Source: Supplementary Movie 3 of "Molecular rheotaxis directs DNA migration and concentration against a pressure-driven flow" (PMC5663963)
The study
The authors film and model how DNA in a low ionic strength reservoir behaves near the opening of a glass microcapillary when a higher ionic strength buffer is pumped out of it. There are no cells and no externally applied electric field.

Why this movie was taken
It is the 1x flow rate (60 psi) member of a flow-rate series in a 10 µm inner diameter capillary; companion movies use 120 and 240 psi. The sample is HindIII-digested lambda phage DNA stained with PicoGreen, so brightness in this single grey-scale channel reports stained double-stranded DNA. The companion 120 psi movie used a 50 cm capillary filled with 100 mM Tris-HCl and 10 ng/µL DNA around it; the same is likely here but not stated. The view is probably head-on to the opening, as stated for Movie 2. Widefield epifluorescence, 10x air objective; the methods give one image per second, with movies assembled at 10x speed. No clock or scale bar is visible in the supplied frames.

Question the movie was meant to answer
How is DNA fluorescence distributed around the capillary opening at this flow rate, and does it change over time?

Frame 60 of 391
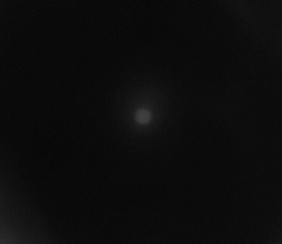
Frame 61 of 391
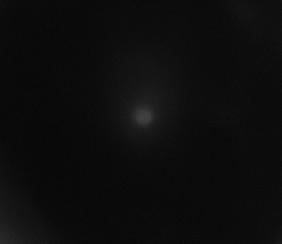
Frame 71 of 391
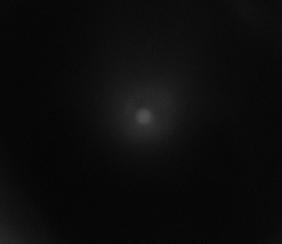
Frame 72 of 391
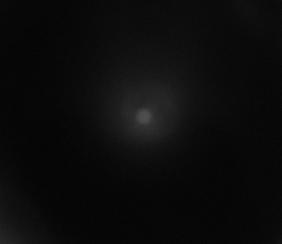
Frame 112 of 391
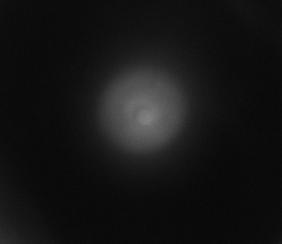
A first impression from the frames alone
Stained DNA builds into a dense cloud in front of an outflowing bore for about three minutes, behind a slowly moving edge. Seen: only the bore disc and a weak haze through frame 58, a halo by 60, a rounded cloud by about 92 to 101, then steady brightening to about 246 while the sharp edge moves little. Established: outflow at this pressure would clear a passive puff this size in about a second if the companion-movie dimensions apply. Inference: DNA is held or continually recaptured against the flow. The filling time far exceeds the time for salt to cross the cloud, so DNA supply from the reservoir probably limits the rate. Leakage of DNA from the bore is less likely but not excluded.

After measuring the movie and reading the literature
DNA piles up against an outflowing jet
When salty buffer is pumped out of a tiny glass tube into dilute stained DNA, a bright DNA cloud with a nearly fixed edge builds up at the opening over roughly 190 frames, which is the very effect the source paper was written to describe.

The missing tests come first. Nothing in these files varies the salt, removes DNA from the reservoir, logs the pressure or tracks single molecules for Movie 3, so its mechanism rests on companion movies and on the paper's own controls.

The observation is real: one growth event in one movie. Before frame 59 only the bore glows. Ring signal beside the bore leaves its noise at frame 60 and climbs from about 2 to 194 grey levels at frame 246, its maximum. From frame 91 to 241 the half-maximum diameter changes only from 81 to 84 px: the cloud fills rather than spreads. Saturation, repeated frames and background shifts do not explain it. Afterwards it dims a little and widens.

Three of five other movies show growth (1, 4, 5); the one no-flow movie shows none; Movie 6 opens already saturated. At 120 and 240 psi DNA collects as a doughnut with a hole that is wider at the higher flow, as expected if drag opposes inward migration.

The first reader inferred that DNA is held or recaptured against the flow. That is supported. If Movie 4's dimensions apply, outflow would clear the cloud's volume in 0.1-0.3 s. The paper reports no concentration with matched or reversed buffers, or with Tris-HEPES, and no DNA left to inject after matched-buffer outflow. It explains the trap as an electric field made by unequally diffusing ions, balanced by drag. That reservoir supply limits filling is plausible inference, not shown.

Three results count against a clean story. In Movie 3 the signal starts beside the bore and falls off outwards, so this movie alone cannot exclude leakage; Movies 4 and 5, where it starts away from the bore, argue against it. Supplementary Fig. 8 shows roughly ten-fold concentration without applied pressure, against over a hundred-fold with it, so flow strengthens the effect rather than being its sole requirement. And the clock is uncertain: Methods say one image per second, yet the Movie 4 panel labelled 30 s resembles frames about 95-160 after onset, so growth may have taken about a minute or less. The gap from sub-second clearing remains large either way.

The nearest known paper is the source paper itself. It names, shows and explains the effect; only this movie's growth curve appears unplotted. I score it as ordinary and already published.

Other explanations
1. DNA or stain leaving the bore, then trapped (about 5%). FOR: bore glows before onset; in Movie 3 the first excess is next to the bore (frame 60: +11.5 at 8-14 px, +2.2 at 28-36 px); the authors trapped bore-fed DNA in reverse mode. AGAINST: in Movies 4 and 5 the early excess is larger away from the bore than in it (Movie 4 frame 29: +1.8 at the bore, +7.7 at 20-28 px; Movie 5 frame 46: -2.8 at the bore, +5.8 at 36-46 px); the stated companion set-up has DNA outside; the authors report that reverse mode is slower. My bore-brightness test is weak: the bore does not fade in Movie 3, but overlying cloud could hide fading, and in Movie 5 it dips by 2-4 levels against an SD of 2.
2. Diffusive accumulation without outflow (about 2%). FOR: Supplementary Fig. 8 plots about 7-13-fold at t = 0 and about 9-30-fold after 2 min without pressure; Fig. 4a also shows several-fold at 0 psi. AGAINST: about 130-190-fold with 200 psi in the same figure; Movie 2 flat; growth starts abruptly at frames 59-60. No pressure log exists for Movie 3.
3. Stain brightening in changed salt (<2%). FOR: Supplementary Fig. 3 warns of it. AGAINST: simulated field near the bore settles in about a second, and molecule counts rise up to thousands-fold (Fig. 4b).
4. Lamp, exposure, focus or display (<1%). AGAINST: only the cloud rises.
5. Streaming potential (<1%). AGAINST: PVP test and neutral-wall simulation.

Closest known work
PMC5663963 (opened): the nearest, with the same movie, effect and mechanism; what is left over is only a measured growth and edge curve for this movie. PMC9686125 (opened, selected passages): salt gradients between steady streams gather and hold polystyrene nanoparticles in dead-end grooves within minutes, and it cites the source paper; grooves and beads, no opposing jet, no DNA. PMC10416570 (opened, but the keyword search returned only the heading; abstract): beads and liposomes gather in stripes in continuous flow. PMC6382859 (abstract only): spontaneous preconcentration by ion exchange and imbibition.

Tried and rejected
Duplicates, saturation and background shifts in Movie 3: none explains the rise. Bore dimming as a leakage test: inconclusive because the cloud lies over the bore. Onset profiles in Movies 3, 4 and 5: outward-falling in Movie 3, off-bore in Movies 4 and 5, so only the latter two speak against leakage. Steepest-slope edge finding was unreliable before about frame 101, so half-maximum area was used. Time calibration from Supplementary Fig. 4b: a visual range only. Searches found no independent report of this geometry. My first draft said Supplementary Fig. 8 shows little concentration without pressure; opening it showed roughly ten-fold, and that is corrected.

